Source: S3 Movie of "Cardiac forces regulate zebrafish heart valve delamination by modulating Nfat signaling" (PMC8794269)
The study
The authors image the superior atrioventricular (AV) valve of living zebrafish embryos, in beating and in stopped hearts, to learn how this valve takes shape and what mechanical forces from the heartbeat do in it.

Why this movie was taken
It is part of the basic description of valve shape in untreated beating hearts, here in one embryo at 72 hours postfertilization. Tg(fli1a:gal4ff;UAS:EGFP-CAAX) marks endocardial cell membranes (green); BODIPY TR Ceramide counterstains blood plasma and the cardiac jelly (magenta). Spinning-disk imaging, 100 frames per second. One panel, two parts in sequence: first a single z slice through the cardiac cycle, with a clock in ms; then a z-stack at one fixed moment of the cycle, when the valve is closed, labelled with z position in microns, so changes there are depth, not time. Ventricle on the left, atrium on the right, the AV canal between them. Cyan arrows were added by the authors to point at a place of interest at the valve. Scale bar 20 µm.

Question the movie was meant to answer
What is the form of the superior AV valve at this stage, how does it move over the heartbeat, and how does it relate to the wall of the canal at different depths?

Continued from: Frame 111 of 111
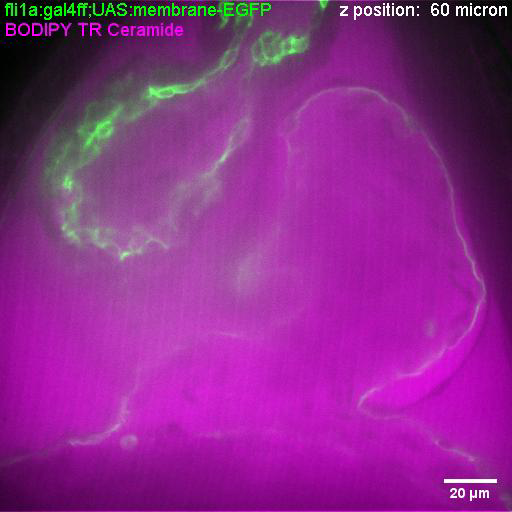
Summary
The AV canal works as a soft gate between two pumping chambers. The atrium empties through it into the ventricle, then bulky endocardial tissue on its walls meets and blocks the way back. The slice opens sealed (0 ms) and shows openings near 40, 310 and 580 ms and closures near 170, 440 and 700–720 ms, a beat of about 270 ms. The tissues begin to part as the ventricle reaches its smallest size, and the ventricle widens before the atrial wall clearly moves, so ventricular relaxation probably starts opening and atrial contraction then drives most flow. Before contact, the canal wall moves toward the atrium while the superior tissue thickens from a folded band into a wedge, then a plug. The ventricular free wall moves clearly inward only about 40 ms after contact. The plug holds while the ventricle contracts and the atrium refills, its seal shifting ventricleward; no red cells were seen crossing backward. The stack (0–60 µm), held just before opening, then shows canal tissue at about 10–50 µm, with the chambers separate outside that depth.

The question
The movie answers this partly. It clearly shows a thick, layered, deformable superior valve rather than a thin free flap, folding against the wall when open and plugging the canal when closed (frames 14–80, repeated over three beats). Form varies with depth: a thin superior band opposite a thicker inferior cuff at 16–22 µm, a bulky mass enclosing a ceramide-positive pocket at about 24–34 µm, and probable wall attachment near 44 µm (frames 89–103). The beating slice matches the 32 µm plane. The arrow marks, late in each closed phase, a notch on the ventricular side between superior tissue and wall, and at 36–42 µm a gap runs inward from it. The valve is therefore probably at the start of separating from the wall there. Whether the cleft is already open stays unclear, because haze blurs the borders; depth was sampled only in the closed state.

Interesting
First, the pocket inside the superior valve is not clear at first contact, widens late in the closed phase, and narrows after opening. It lies where a 76-hour embryo of this study has a plasma-filled space open to the ventricle, and in other work the superior valve forms when its two-layered cell sheet splits, within an hour [PMC13025464]. It could be that space just starting, or jelly reshaped by folding. I am sure it changes in this plane, unsure of its contents. Injecting a blood-restricted dextran alongside a hyaluronan sensor, in beating and stopped hearts, would distinguish them.

Second, the canal wall moves before the valve tissues touch, suggesting that canal muscle contraction helps close the valve. The order is repeatable, the cause is a guess; ventricular pull or pressure could contribute. Imaging calcium in canal muscle together with wall motion and red-cell velocity, then locally blocking that contraction, would test it.

Third, the atrial endocardium crumples away from muscle over a thickening jelly-like layer during emptying, then smooths on refilling. The jelly may help muscle shortening displace more blood. The crumpling is clear, this function speculative. Hyaluronidase treatment, with stroke volume measured, would test it.

